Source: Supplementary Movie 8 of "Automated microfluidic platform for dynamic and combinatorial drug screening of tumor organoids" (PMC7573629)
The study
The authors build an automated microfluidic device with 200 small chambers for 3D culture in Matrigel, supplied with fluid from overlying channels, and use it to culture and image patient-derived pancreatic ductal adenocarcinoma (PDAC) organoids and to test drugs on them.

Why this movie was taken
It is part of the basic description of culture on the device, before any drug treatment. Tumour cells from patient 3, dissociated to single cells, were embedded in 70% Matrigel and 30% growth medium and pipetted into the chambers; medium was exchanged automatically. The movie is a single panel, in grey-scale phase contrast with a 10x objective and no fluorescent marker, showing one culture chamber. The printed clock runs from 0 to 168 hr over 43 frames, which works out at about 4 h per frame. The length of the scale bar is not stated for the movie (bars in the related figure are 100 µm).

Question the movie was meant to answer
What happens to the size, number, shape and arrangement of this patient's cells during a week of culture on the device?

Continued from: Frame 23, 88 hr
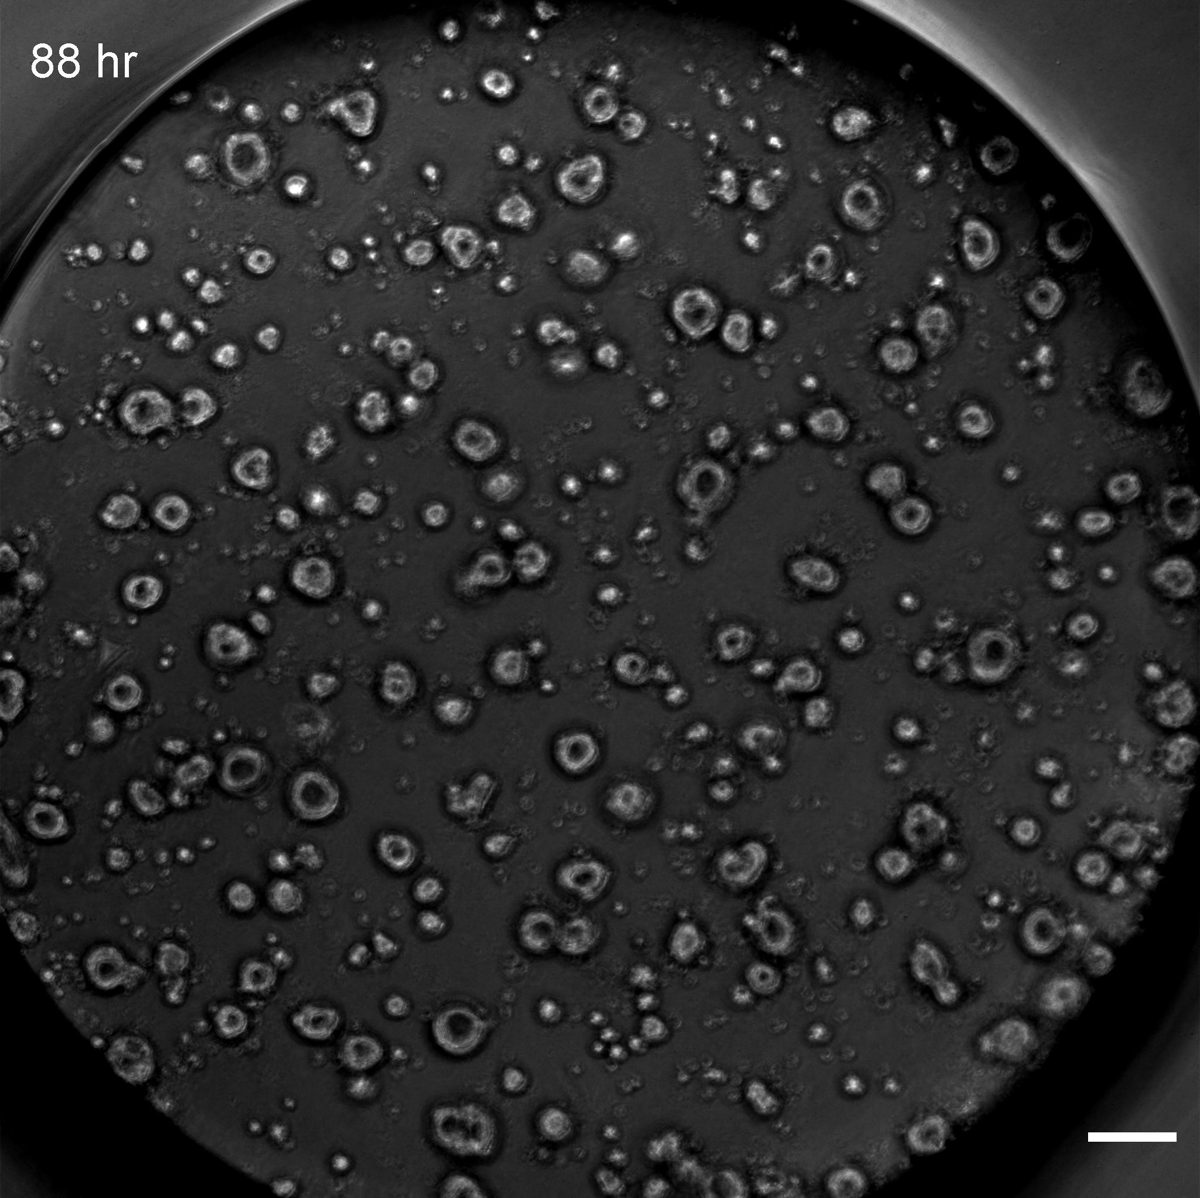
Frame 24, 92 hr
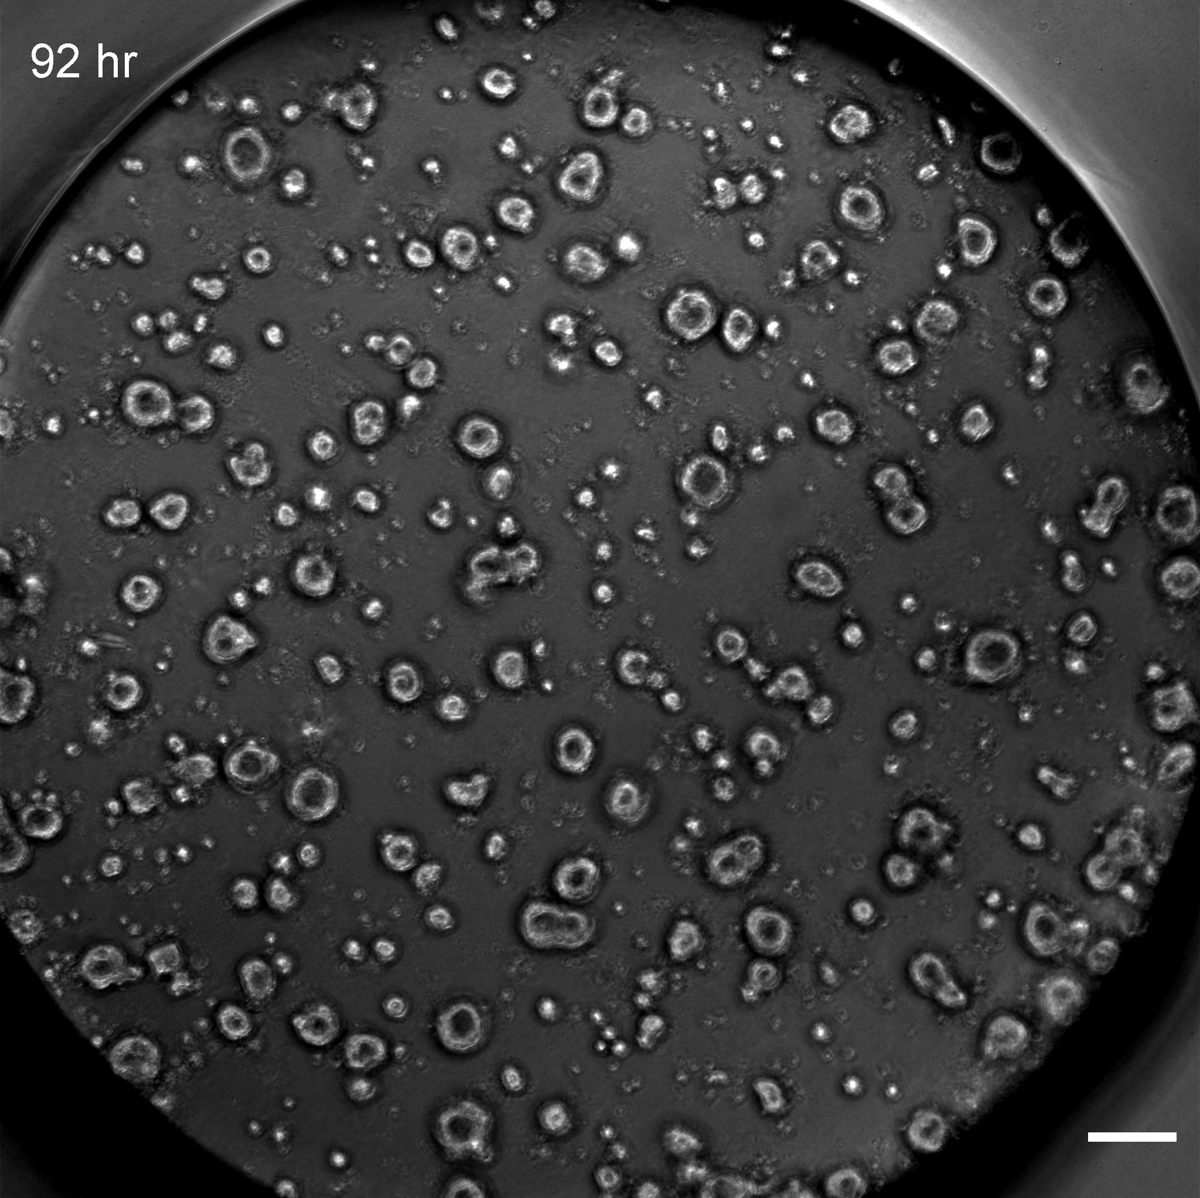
Several touching organoids now fuse within 4 hours, and both steps proposed at 88 hr appear. Below the chamber's centre, two adjoining rings become one smooth capsule with a long, apparently undivided interior. The double-centred body near the lower wall now has a single dark centre, as expected if its cells cleared the partition after the outside had closed. If these centres are lumens, the partition cells probably slid into the shell, letting the fluid spaces connect.

Other joins are at an earlier stage. A pair left of centre forms an irregular, lobed mass, two separate bodies near the right wall meet in a dumbbell, and a touching pair right of centre now shares a peanut-shaped outline. Cortical tension has probably not yet widened their necks.

The large ring above centre rounds and loses its tail, its interior looking broader, though sharper focus may exaggerate this. The flat cell on the left narrows into a thin spindle, suggesting active spreading and crawling.

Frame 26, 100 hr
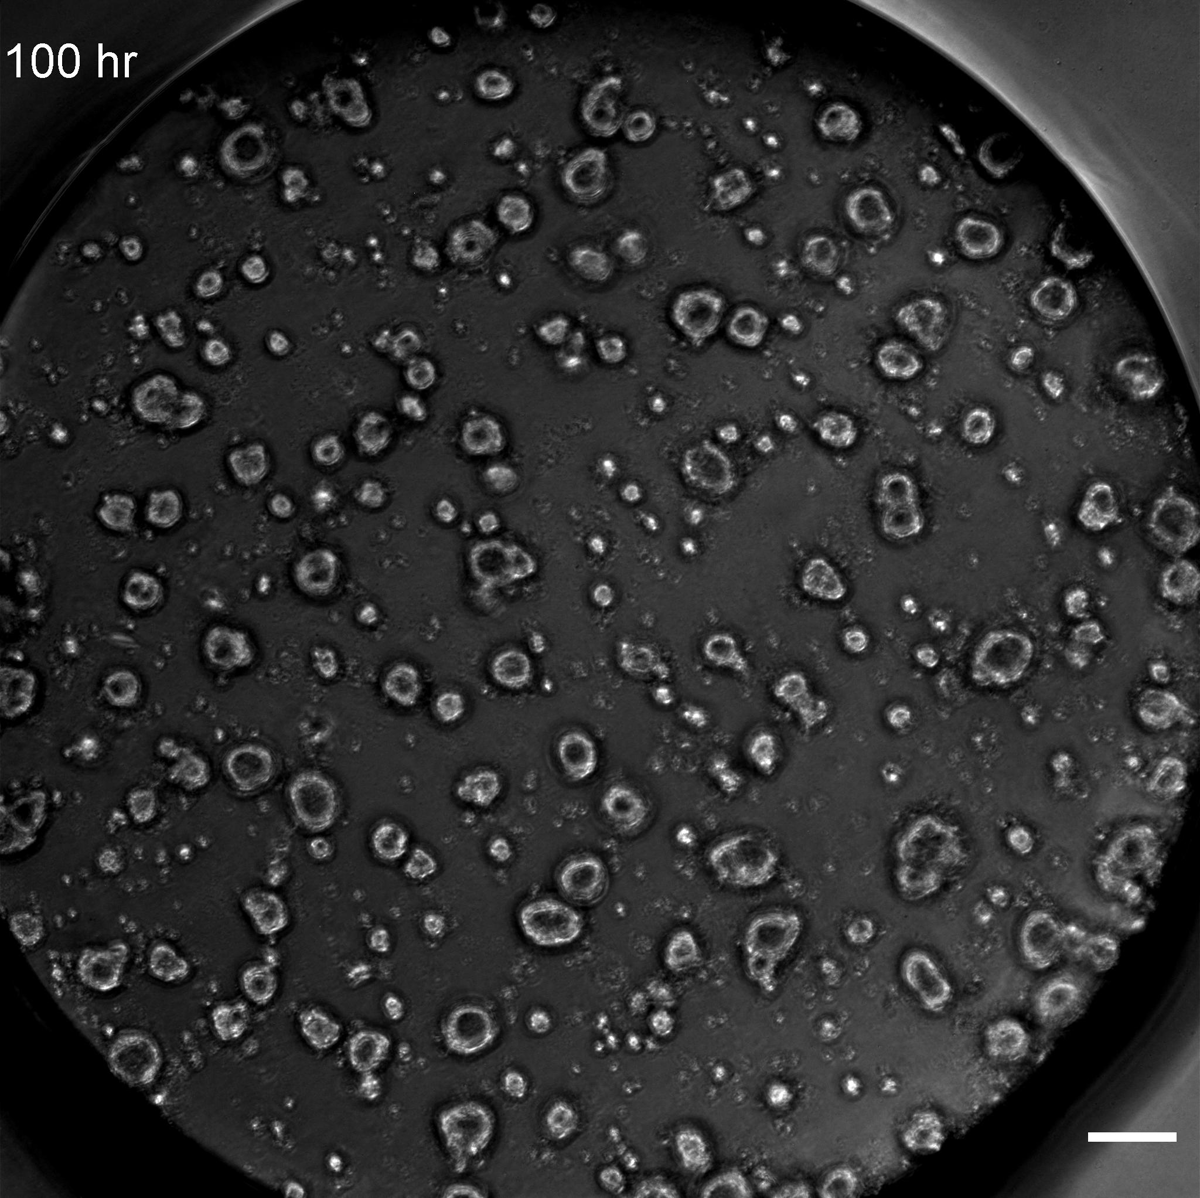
Fusion now works at several stages at once and gives larger organoids. Toward the lower right, a ring and the smaller body below it are stacked by 96 hr and form one big, lobed mass by 100 hr. Near the right wall, the dumbbell seen at 92 hr loses its neck and becomes one compact body within 8 hours, probably as cadherin contacts spread and cortical tension widens the join.

Interiors follow at their own pace. A two-lobed body below and right of centre becomes a broad oval with one dark centre, whereas the peanut-shaped pair smooths outside but keeps two. The capsule below centre looks divided again at 96 hr before rounding, so I called its interior undivided too early.

Single shells also reshape without joining anything: one ring in the upper left turns from an upright oval into a rounder outline while its mean diameter stays the same, which fits cortical tension redistributing its wall rather than division or fluid uptake. Large rings above centre and at the right become less circular, probably by remodelling, so even established shells stay plastic.

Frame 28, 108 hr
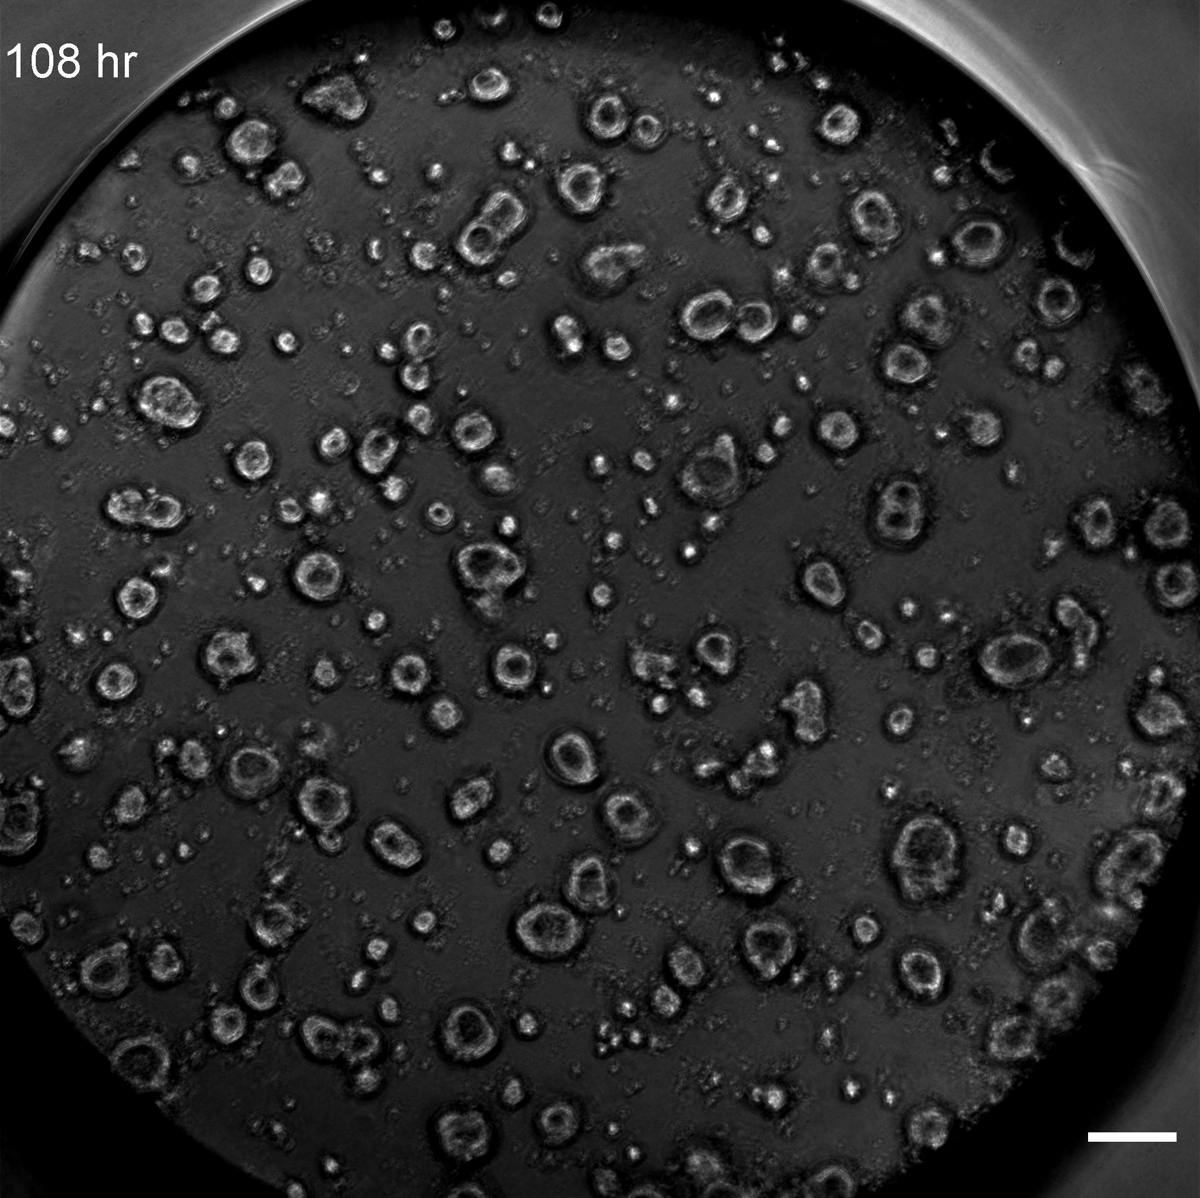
Fusion continues by short-range contact, and the join again closes outside before the interiors meet. In the upper left, two separate rings touch by 104 hr and share one capsule-like outline by 108 hr, still with two dark compartments; a pair near the left wall also joins into a dumbbell. A smaller body in the lower left, already joined but notched at 100 hr, smooths into an oval by 104 hr, probably because cadherin contacts spread quickly where little tissue must rearrange. The twin-centred organoid right of centre still keeps its partition, so interior joining can lag by many hours.

Shells also recover their shape: the large ring at the right smooths into a broad oval, and the tailed body in the lower right compacts, fitting renewed cortical tension.

Fusion is not the only route to size. Solitary rings that join no visible neighbour widen by about 5–15% over these 8 hours, probably through division, fluid uptake or both. The upper-left ring that rounded by 100 hr goes the other way, slightly narrower with its dark centre largely filled; fluid loss, reshaping or focus could explain this.

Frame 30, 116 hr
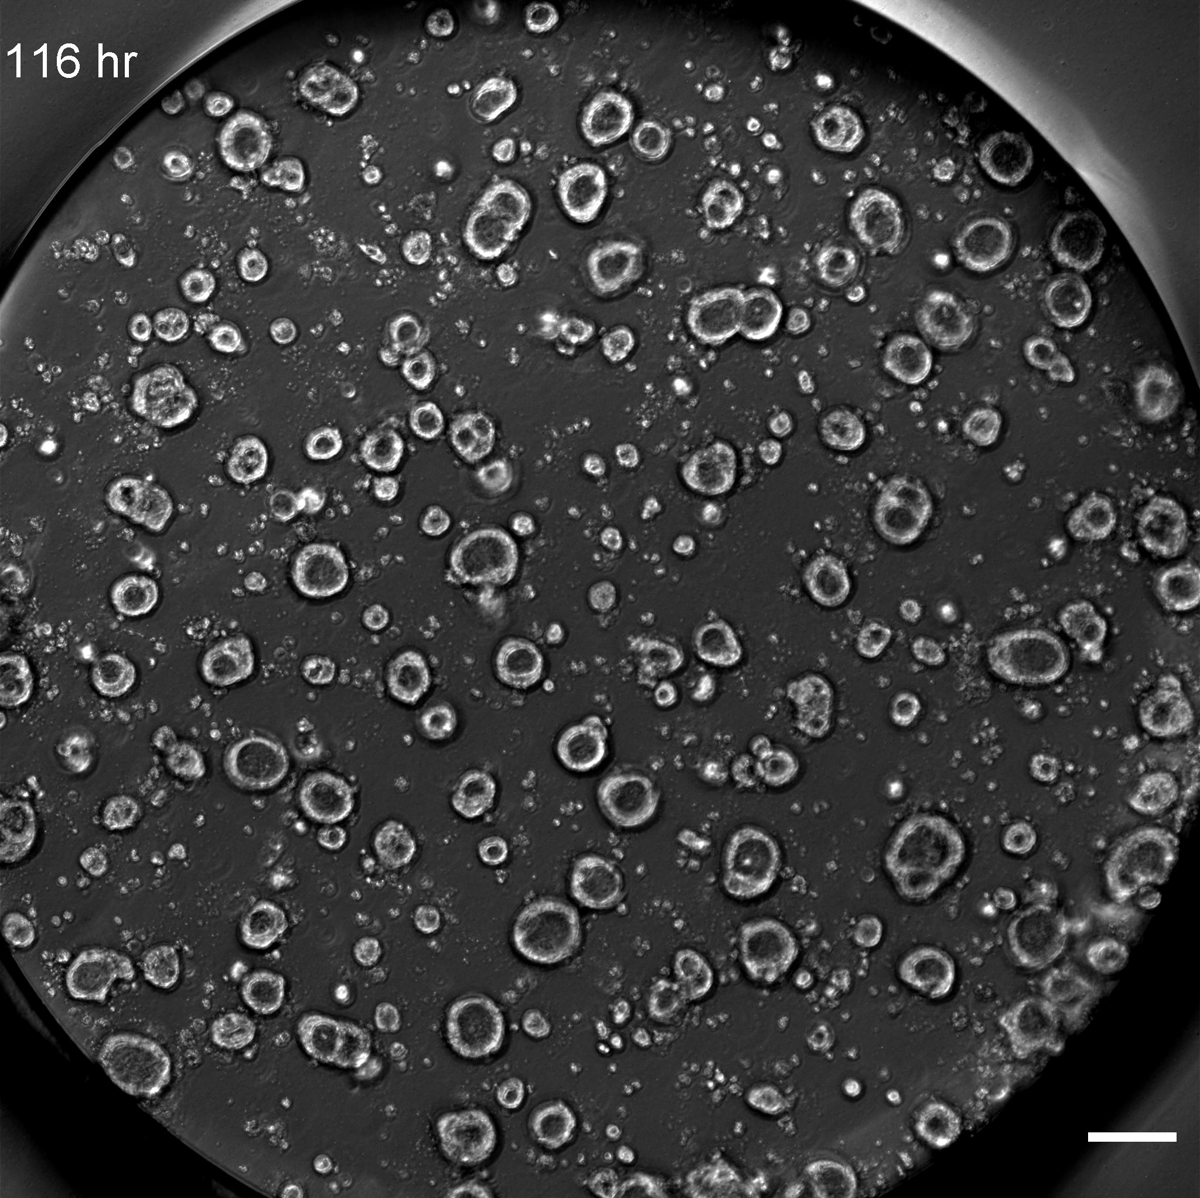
Organoids are finishing earlier joins, with outer surfaces again rounding before interiors merge. In the upper half, two touching rings share one outline by 116 hr but keep a wall between their dark centres, and a dumbbell in the lower left becomes a two-chambered capsule. The upper-left capsule, the twin-centred organoid right of centre and the large organoid at the lower right also still show partitions. Cadherin-linked tension can probably smooth an outer surface within hours, while cells in the partition must exchange neighbours or leave before any lumens connect.

Single organoids recover too: two tailed bodies above centre draw in their tails by 112 hr and are rounder by 116 hr, fitting cortical contraction. One near the lower left wall instead sends out a hooked extension without joining its neighbour.

Clearer rings appear almost everywhere only at 116 hr, when focus and lighting also change, so they do not show a sudden wave of lumen formation or growth.

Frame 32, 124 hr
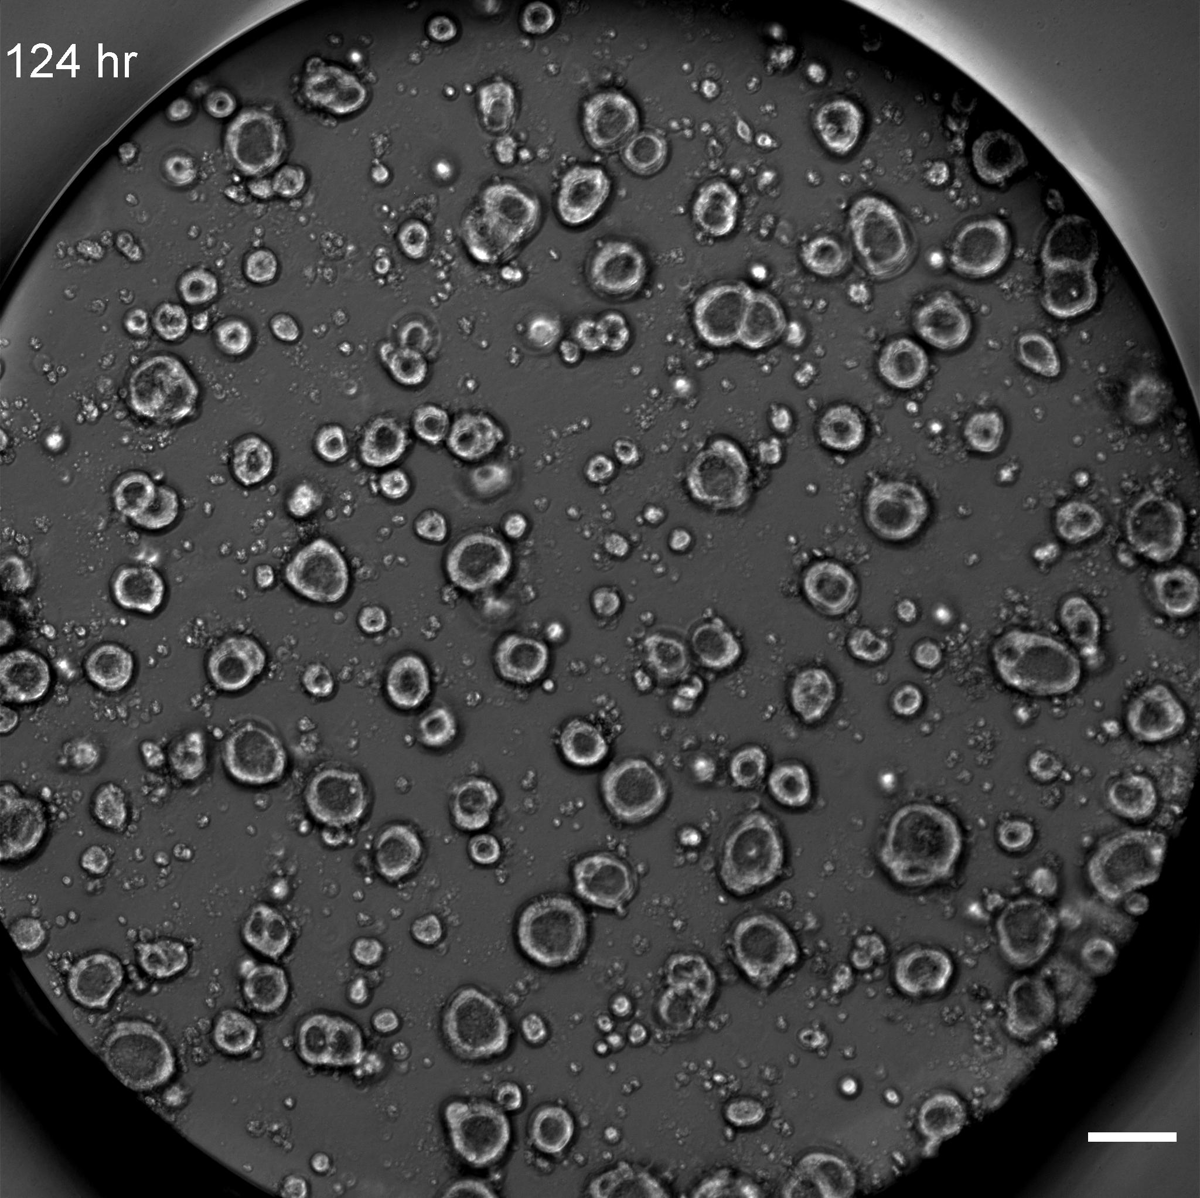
Interiors are now catching up with outer surfaces that closed long before. The twin-centred organoid right of centre rounds up and shows one dark centre by 124 hr, about a day after its outline smoothed. The large organoid at the lower right also rounds, its partition reduced toward one end. Partition cells probably exchange neighbours and move into the shell, perhaps helped by luminal pressure, which drives lumen fusion in mouse-type pancreatic spheres in culture (PMC12238380), though focus may hide a thin wall here.

New joins still form: two rings near the upper right wall share one outline by 124 hr, with a wall between their chambers, and a touching pair near the lower wall right of centre becomes a two-chambered body. The lobed mass on the left now shows two overlapping rings. A two-part body below the upper-right pair becomes a smooth oval, and the hooked organoid at the lower left draws in its extension, fitting cortical tension.

Solitary rings with no visible partner also widen by about 4–10%, so fluid uptake, division or both add size without fusion. A bright particle persists within one lower ring's dark centre, possibly a cell shed into a lumen.

